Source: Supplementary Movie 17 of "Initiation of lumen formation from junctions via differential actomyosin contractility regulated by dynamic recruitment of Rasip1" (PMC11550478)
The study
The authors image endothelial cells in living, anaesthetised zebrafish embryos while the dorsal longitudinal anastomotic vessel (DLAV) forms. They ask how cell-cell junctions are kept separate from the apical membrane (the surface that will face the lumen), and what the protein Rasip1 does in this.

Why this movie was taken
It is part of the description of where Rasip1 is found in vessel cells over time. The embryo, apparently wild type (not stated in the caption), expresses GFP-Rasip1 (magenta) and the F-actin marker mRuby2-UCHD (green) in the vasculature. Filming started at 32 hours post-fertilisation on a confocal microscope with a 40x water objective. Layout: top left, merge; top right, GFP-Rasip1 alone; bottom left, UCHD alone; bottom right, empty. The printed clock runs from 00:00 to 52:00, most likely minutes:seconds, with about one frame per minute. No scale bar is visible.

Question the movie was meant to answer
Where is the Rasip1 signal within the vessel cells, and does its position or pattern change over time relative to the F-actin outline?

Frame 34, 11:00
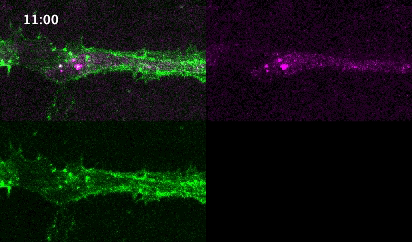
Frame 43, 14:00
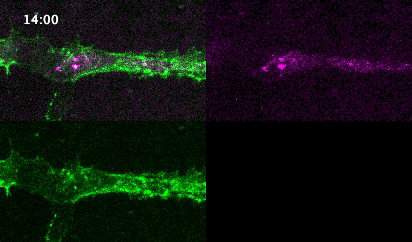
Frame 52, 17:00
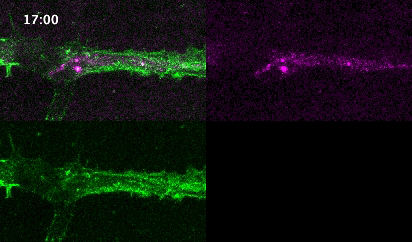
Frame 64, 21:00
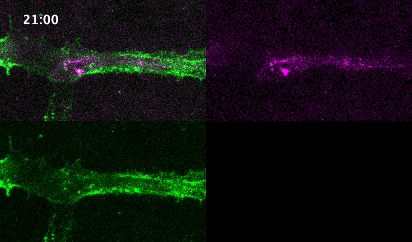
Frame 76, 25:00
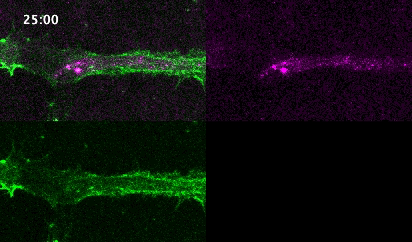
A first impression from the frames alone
A Rasip1-poor area opens within the Rasip1 site and then refills without becoming a visible lumen. Frames: from about 13:00 the main GFP-Rasip1 cluster and the dorsal spot separate, and the area between them is darkest at 22:00-23:00. It is partly enclosed by the oblique strand and is bright again by 26:00. Established: apical patches in the DLAV form inside junctional rings, and Rasip1 has been reported at both junctions and apical membrane. Inference: this may be a small apical patch bordered by Rasip1 and then entered by it, which is the relocation the study looks for. It may instead be an abortive patch that opened and collapsed, or a transient vesicle or vacuole that excludes the protein. A failed or reversible opening would be the more novel reading.

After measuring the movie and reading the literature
Dim gap between two moving Rasip1 clusters
In one growing zebrafish vessel, two bright clumps of the protein Rasip1 drift apart for about ten minutes and come together again, and the dim area between them can mostly be explained by their spacing, with no evidence that a small lumen opened and failed.

Rasip1 is thought to move between the edge of a forming vessel compartment, where cells are joined, and the apical membrane that will face the lumen. The first reader saw a dark area open within the Rasip1 site and refill, and suggested a small apical patch, a failed opening or a vacuole.

First, what could not be tested: this movie has no junction marker, no apical marker and no depth series. The identity of the dark area is therefore open, and so is the cause of the cluster movement. It is one event in one movie.

The event is there. The main GFP-Rasip1 cluster moves ventrally while the dorsal spot stays nearly still. Spacing grows from about 6-8 pixels at 10-12 min to 11 at 23 min, then falls to 5 by 28 min. Signal between them drops from 133 at 10 min to 38 at 21 min and is above 100 again at 25 min. A closed pocket is much less certain: it is deeper than every control in 1 of 53 frames and deeper than apical controls in 2, and it is open in between.

The proposed biology is not supported. Gap brightness follows spacing, also before the clusters merge (Spearman -0.82, 14 frames), and at matched spacing is equal while opening (10 frames) and closing (3 frames). The site's total Rasip1 and the ventral vessel edge hardly change. The simplest account is two Rasip1 pools drifting apart and together over diffuse apical Rasip1; I put it at 70%.

Several results weaken this. The refilling test has few closing frames and allows modest real filling. F-actin rises outward from the gap in 4 of 5 frames, though no more than around random points. The darkest spot touches background at 20 min.

Other movies do not settle it. Dark pockets between clusters occur in 2 of 3 opened, but 96 of the 107 that appear and vanish in Movie 15 last a single frame and may be noise. None was seen to open and refill over minutes.

The paper uses this movie in Fig. 6G for clusters moving from boundary to apical domain, but its panels jump from 7 to 29 min. The text calls apical Rasip1 non-uniform, and Fig. 9 draws reversible relocation. The same group's PMC11564304 reports immature junctional rings that collapse in wild type. What is left as new is the timing of one skipped gap. A tiny transient subdivision remains possible at about 5%.

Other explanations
1. Local constriction and relaxation of the boundary carries the clusters apart and together (about 15%; could be the cause of the best explanation). For: the paper and PMC11564304 report local constrictions with Rasip1 or Heg1 recruited. Against: the ventral edge does not move; no myosin marker, so untested.
2. A small abortive junctional ring or apical patch (about 5%). For: collapsing immature rings are reported in wild type (PMC11564304); one pocket (21:00) deeper than all controls; some filling not excluded. Against: pocket open again at 23:00, no F-actin rim beyond chance, the site is inside the mask the authors drew as apical domain.
3. A transient vesicle or vacuole that excludes Rasip1 (about 4%). For: dark, roundish, F-actin-dim at 21:00-22:00. Against: signal mostly about twice background; closed pocket lasts single frames.
4. Noise, focus or display effect alone (about 6%). For: single-frame pockets also occur in diffuse apical membrane (3 in 992 px against 4 in 616 px). Against: the cluster separation is smooth over more than ten frames, and site total and background show no step.

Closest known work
Nearest: PMC11550478 (source, passages and figures opened): same movie; Rasip1 clusters relocate between boundary and apical domain and are unevenly spread. Left as new: only the timing of one gap between two clusters, which the panels skip.
PMC11564304 (passages opened): same group and vessel; pockets oscillate by local constriction, and wild type shows 'transient establishment and subsequent collapse of immature junctional rings'. Reversible opening is thus in print, at the initial adhesion site, with myosin enrichment rather than as a GFP-Rasip1 gap.
PMC8380458 (passages opened): Rasip1 at apical membrane first and junctions later (fixed staining); luminal pockets outside junctions interpreted as large vesicles or vacuoles.
PMC4733052 (search abstract only): HEG1 anchors Rasip1 at junctions.

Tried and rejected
Gap as void: mostly near the diffuse level, but its 3x3 minimum touches background at 20:00. Sealed ring: beyond every control in 1 of 53 frames, beyond apical controls in 2. Separate refilling: none detected, low power with 3-5 closing frames. Gain or loss of Rasip1: site total steady. F-actin rim: present in profile at 20:00-23:00 but within the random-point null; my first reading by eye, that there was no rim, was too firm. Following pockets elsewhere: nearly all last one frame, so my first statement that Movie 15 supports ordinary patchiness is weakened. The dorsal vessel edge was unstable and is not used. The spacing tracker has a floor near 5 px; the correlation was repeated without merged frames.

